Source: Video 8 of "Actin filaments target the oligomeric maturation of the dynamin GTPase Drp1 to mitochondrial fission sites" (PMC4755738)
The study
The authors use live-cell microscopy of human U2OS osteosarcoma cells, together with purified proteins, to ask how Drp1, a cytosolic protein that forms oligomers and is part of the mitochondrial fission machinery, comes to be on mitochondria and how this relates to fission.

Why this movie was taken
It is part of the set taken at higher spatial resolution, by 3D structured illumination microscopy, to look at the size and shape of Drp1 spots and of the mitochondria under them. The cell is from a line stably expressing GFP-Drp1 (green) with endogenous Drp1 partly suppressed by shRNA; bright green spots (puncta) are taken to be Drp1 oligomers. Tom20-mCherry (red), transiently expressed, marks the outer mitochondrial membrane. No drug treatment is mentioned. Single merged panel of a small region, one image every 4.5 s, 10 frames, about 40 s; clock in min:sec. Scale bar 1 µm.

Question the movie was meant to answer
How do the Drp1 puncta and the mitochondrial outer membrane at those sites behave over time, in shape, size and position?

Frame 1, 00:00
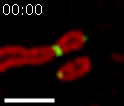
Drp1 is a dynamin-family GTPase that cycles between the cytosol and the mitochondrial outer membrane, where receptors such as Mff recruit it. In other work, it assembles into oligomers that can wrap a mitochondrion, and GTP hydrolysis then drives constriction towards fission. Oligomers can also sit on mitochondria without dividing them, so this movie asks whether a punctum grows, moves or changes shape as the membrane beneath it changes.

Here, a long mitochondrial tubule ends in a short bulb, and the brightest Drp1 assembly lies across the junction between them. The assembly is a band about 0.2 µm long and 0.1 µm thick, oriented across the organelle's axis, as expected for a collar or partial collar, though a single view cannot show whether it fully encircles the membrane. Tom20 outlines the outer membrane around a darker interior, and the mitochondrion narrows at the band, to roughly two thirds of the tubule's width further back, so this site already looks constricted. Whether the tubule and bulb are still continuous is unclear, because Tom20 is hard to follow beneath the bright Drp1 and a thin neck could fall below SIM resolution.

Smaller, dimmer Drp1 puncta sit at the bulb's far tip and at one end of a separate short mitochondrion. These end-on oligomers could be remnants of earlier divisions or newly assembled, non-dividing ones.

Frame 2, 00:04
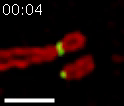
The main Drp1 assembly keeps its grip on the junction while the mitochondrion moves and reshapes around it. The band travels with the tubule end and bulb by less than 0.1 µm and turns by about 20°. It stays across the organelle's axis, about 0.23 µm long and as bright as before, so this oligomer appears bound to the membrane rather than drifting past it. The bulb has become shorter and rounder, which could reflect tension relaxing into a more spherical compartment, or simply a tilt. Tom20 shows no clear gap at the band, so neither separation nor further constriction can be claimed yet.

The small puncta behave differently. Drp1 at the bulb's far tip is no longer detectable, probably because it disassembled or left the focal plane. The punctum on the neighbouring short mitochondrion stays at the same end and becomes nearly twice as bright, which may mean added subunits or better focus. That mitochondrion remains undivided, so Drp1 there is not visibly driving fission over this interval.

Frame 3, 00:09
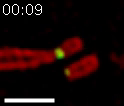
The main Drp1 oligomer becomes more compact while keeping its hold on the junction. The band shortens across the organelle's axis, from about 0.23 to 0.18 µm, and thickens along it, from about 0.09 to 0.14 µm, without obviously losing signal. That would fit a collar tightening around the membrane, with subunits rearranged rather than shed, but one interval cannot exclude tilt. The oligomer shifts about 0.1 µm together with the bulb, and Tom20 still abuts it on both sides, so no separation is visible.

The bulb is narrower and elongated again, tapering toward Drp1. This weakens my earlier idea that it was relaxing into a sphere; it is more likely flexing or rotating.

On the neighbouring mitochondrion, the end punctum moves with its organelle by just under 0.1 µm, which supports membrane attachment. It is now dimmer, so the earlier brightening was not sustained growth; subunit exchange or focus could explain both changes. That mitochondrion stays undivided.

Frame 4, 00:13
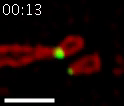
The main Drp1 oligomer holds its place at the junction and grows brighter by at least half, while becoming rounder, about 0.19 µm across the organelle and 0.16 µm along it. Tom20 dims slightly and the neighbour's Drp1 brightens less, so subunits joining from the cytosol or from Drp1 nearby on the membrane are a plausible cause. Focus may contribute, because the neighbour's small punctum has flickered nearly twofold between frames. Since the oligomer has not shrunk further, the last interval's compaction is not good evidence of a progressively tightening collar.

The tubule changes shape most. Its end swings sideways by just under 0.1 µm while Drp1 barely moves, so the junction acts like a hinge. The slender stretch leading to Drp1 now reaches at least 0.1 µm further back, and Tom20 no longer resolves two walls there. Membrane may be drawn out by pulling or narrowed by outside factors such as ER or actin (neither is labelled), but rotation could also contribute. Tom20 still meets Drp1 on both sides, so fission is not visible.

The neighbouring mitochondrion becomes wedge-shaped, with its persistent Drp1 punctum at the tapered end. Both move together by under 0.1 µm, again without division.

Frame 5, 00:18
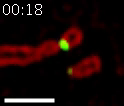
The main Drp1 oligomer keeps the signal it had gained and rides with a swinging mitochondrial tip. Its brightness stays at least half again above the first 9 s while the neighbour's Drp1 dims and Tom20 does not brighten, so the gain is better explained by added Drp1 than by a general focus change. In other work, Drp1 accumulates at a constriction as the mitochondrion there narrows towards fission [PMC13364638]. The band is again slightly longer across the axis, about 0.22 µm, but it remains about 0.16 µm thick, so it has become a heavier assembly rather than returning to its first shape.

The tubule bends about 0.6 µm behind Drp1, and the tubule end, Drp1 and bulb all shift the same way, Drp1 by nearly 0.2 µm in 4.5 s, the largest displacement so far. The neighbour's Drp1 punctum hardly moves, so this is not field drift; a cytoskeletal pull or push is likely, though unlabelled. Because the tip now moves largely together, the junction is not the only flexible point, which softens my hinge reading.

The tubule end looks blunter and Tom20 is faint where it meets Drp1, perhaps a narrower neck, but without a clear gap fission cannot be claimed. The neighbour loses its wedge shape, so that tapering was transient, and it does not divide.

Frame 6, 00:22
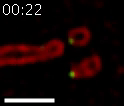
The mitochondrion divides at the main Drp1 site, and over nine tenths of that oligomer's signal is lost within the same 4.5 s. Tom20 now closes around a rounded end on each side of a dark gap about 0.1 µm wide. The bulb moves roughly 0.15 µm away, while the tubule end swells into the space Drp1 had occupied, as expected when a pinched neck is released. A tether too thin to detect remains possible, but the two closed ends make fission the better reading.

A small, dim Drp1 punctum remains on the bulb's new end, and none is visible on the tubule's, so the remnant goes to one daughter. Reconstituted Drp1 scaffolds more often stay intact on one side than split, because the membrane usually breaks at their edge [PMC6286342]; something similar may apply here. A barely detectable trace also lies on the tubule about 0.4 µm behind its new end, where it is narrower. GTP hydrolysis probably drove both the final constriction and disassembly, though their order falls between frames. Focus is an unlikely cause of the loss, since Tom20 stays sharp and the neighbour's Drp1 brightens.

The neighbour's end punctum looks like this remnant, so an origin in an earlier division is possible, but resemblance alone does not show it. Its mitochondrion tapers there again without dividing.

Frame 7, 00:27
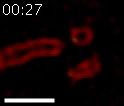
The division holds: the two daughters stay apart and relax into separate compartments. The gap between their closed Tom20 outlines widens to a little over 0.15 µm as the bulb shifts a further 0.05 µm or so away. This makes a persisting tether less likely, though not impossible. The bulb keeps its size and remains a closed ring around a clear interior, while the tubule loses its swollen end. The narrow stretch behind that end widens from about 0.30 to 0.37 µm and reopens into two resolved walls, probably as membrane and contents redistribute once the neck is released, although the tubule's bending and tilting could contribute.

The Drp1 remnant moves with the bulb but is now barely detectable, while the tubule's new end carries no visible Drp1. Continued subunit release to the cytosol would explain this. However, the neighbour's punctum fades even more steeply, to a trace, without any division there. A small focus shift may dim both puncta, so the remnant's fading is not good evidence of disassembly tied to fission. The neighbour keeps its taper at the Drp1-bearing end.

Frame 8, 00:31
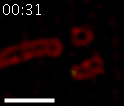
Both daughters stay closed with no Drp1 detectable on either new end, as expected if Drp1 is needed to cut the membrane but not to keep the ends sealed. The dim remnant on the bulb has dropped below detection. Its subunits may have been released to the cytosol, but the neighbour's punctum, which had nearly vanished, is visible again, showing that small Drp1 puncta can fade and return between frames. A little Drp1 could therefore still be on the bulb, out of focus or too weak to see. General bleaching alone does not account for opposite changes in the two puncta.

The bulb hardly moves, and the tubule keeps its full width behind a smoothly rounded end, so the membrane shows no sign of re-narrowing.

The neighbour's Drp1 shifts just under 0.1 µm with its mitochondrion, whose end becomes blunter. Its interior now shows two darker areas with Tom20 between them, but no Drp1 lies there and the outer membrane looks continuous, so a fold or tilt is likelier than division.

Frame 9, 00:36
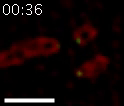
Drp1 is again detectable at the division site, now on both daughters. A distinct punctum sits on the bulb's side facing the tubule, close to where the remnant sat just after fission, and a much fainter one lies on the tubule's new tip. Residual oligomers may have rotated or shifted back into focus, or subunits may have reassembled on receptors at the new ends. The neighbour's Drp1 also looks stronger, so focus could contribute. The bulb's punctum is most simply the same remnant. The tubule tip showed no Drp1 in the frames since fission, so its faint punctum could be an undetected leftover, a new assembly, or an oligomer that slid along the tubule; Drp1 oligomers diffuse along mitochondria and circle their tips in other work [PMC13364638].

The daughters keep separating: their gap widens from about 0.2 to 0.3 µm as the tubule tip draws back and the bulb moves away, so a tether is now unlikely.

The neighbour's Drp1 moves about 0.1 µm with its mitochondrion and stays at the tapered end. Its two dark interior areas are no longer resolved and no division followed, which favours the fold or tilt reading.

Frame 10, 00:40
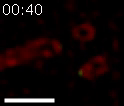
The two daughters remain separate, but they stop moving apart. The tubule tip edges forward by about 0.05 µm and the bulb shifts by a similar amount, leaving their gap near 0.3 µm. The widening at 00:36 therefore looks more like independent jostling than sustained pulling apart.

The bulb's Drp1 punctum fades to a trace while the faint one on the tubule tip persists, so the reappearance at 00:36 was not lasting reassembly. Subunit exchange could explain this flicker, but the bulb also becomes a rounder ring and may have rotated its Drp1 out of focus.

Tom20 breaks into patches around the tubule's end, with a dark break behind its cap. No Drp1 lies there and the upper wall remains faintly traceable, so tilt or weak signal is likelier than a second division; Tom20 is down to about half its starting brightness.

The neighbour's Drp1 dims slightly but stays on the same end. That mitochondrion's dark interior reappears, and it ends the movie undivided. Drp1 marked this end in every frame over about 40 s, though only as a trace at 00:27, so one oligomer may have persisted or subunits may have been lost and replaced.

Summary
Drp1 is recruited from the cytosol to outer-membrane receptors and assembles into oligomers. In other work, GTP hydrolysis by these oligomers constricts and helps cut mitochondria. Here, a Drp1 band about 0.2 µm long already lay across a narrowed junction between a tubule and its terminal bulb at 00:00. From 00:00 to 00:18 it stayed there while the mitochondrion bent and shifted. Its signal was flat until 00:09, then rose by at least half by 00:13 and stayed high at 00:18, as the band thickened along the organelle from about 0.1 to 0.16 µm. At 00:18 the whole tip swung, carrying Drp1 nearly 0.2 µm. By 00:22 Tom20 enclosed two separate ends, and over nine tenths of the oligomer's signal had gone, leaving a small punctum on the bulb. The daughters then rounded or straightened and moved to about 0.3 µm apart by 00:36–00:40, which makes fission the firm reading. Weak Drp1 flickered on the new ends. A second mitochondrion carried an end punctum that moved with it by about 0.4 µm over the movie, without dividing.

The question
The movie answers this partly. The main Drp1 oligomer stayed at one membrane site, moved with it, became brighter and thicker (00:13–00:18), and was mostly lost in the same 4.5 s as visible separation (00:18–00:22). The rise is unlikely to be focus alone, because it lasted two frames while Tom20 and the neighbour's Drp1 did not follow. This fits reports that Drp1 accumulates at constrictions before fission [PMC13364638]. The neighbour shows that Drp1 can occupy a mitochondrial end without visible fission. The movie does not show the oligomer's first arrival. Steady constriction is not demonstrated, because the neck at the band, about 0.2 µm in Tom20, is close to the SIM limit and lies under bright Drp1; for the same reason an already cut neck still held together by Drp1 cannot be excluded before 00:22. Whether disassembly precedes scission falls between frames. Dimming of weak puncta is unreliable: the neighbour's nearly vanished at 00:27 and returned, and Tom20 fell to about half by 00:40.

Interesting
1. The bulb keeps the only clear Drp1 remnant at 00:22, under a tenth of the earlier signal. Another study found Drp1 shared roughly equally between daughters [PMC13364638], whereas reconstituted scaffolds usually stay whole on one side of the cut [PMC6286342]; here most Drp1 is lost instead. The neighbour's end punctum may be an older remnant. Confidence in the asymmetry is moderate (one event); confidence in the punctum's origin is low. Test by following many fissions at sub-second intervals, with photoconvertible Drp1 to trace old subunits.

2. The Drp1 gain (00:13) and the tip's largest swing (00:18) both come just before fission. A larger assembly, an outside force, or both may help break a constricted neck, or the timing may be coincidence. Confidence is low. Test by labelling microtubules, actin and ER, and acutely disrupting each while measuring Drp1 level and the delay to scission.

3. After fission the tubule end swells ahead of a narrower stretch, which carries a very faint Drp1 trace (00:22); the narrowing is gone by 00:27. This could be a second constriction that reversed. Confidence is low, as noise or tilt could mimic it. Test with faster volumetric imaging, plus a matrix marker to measure tubule width against Drp1 signal.

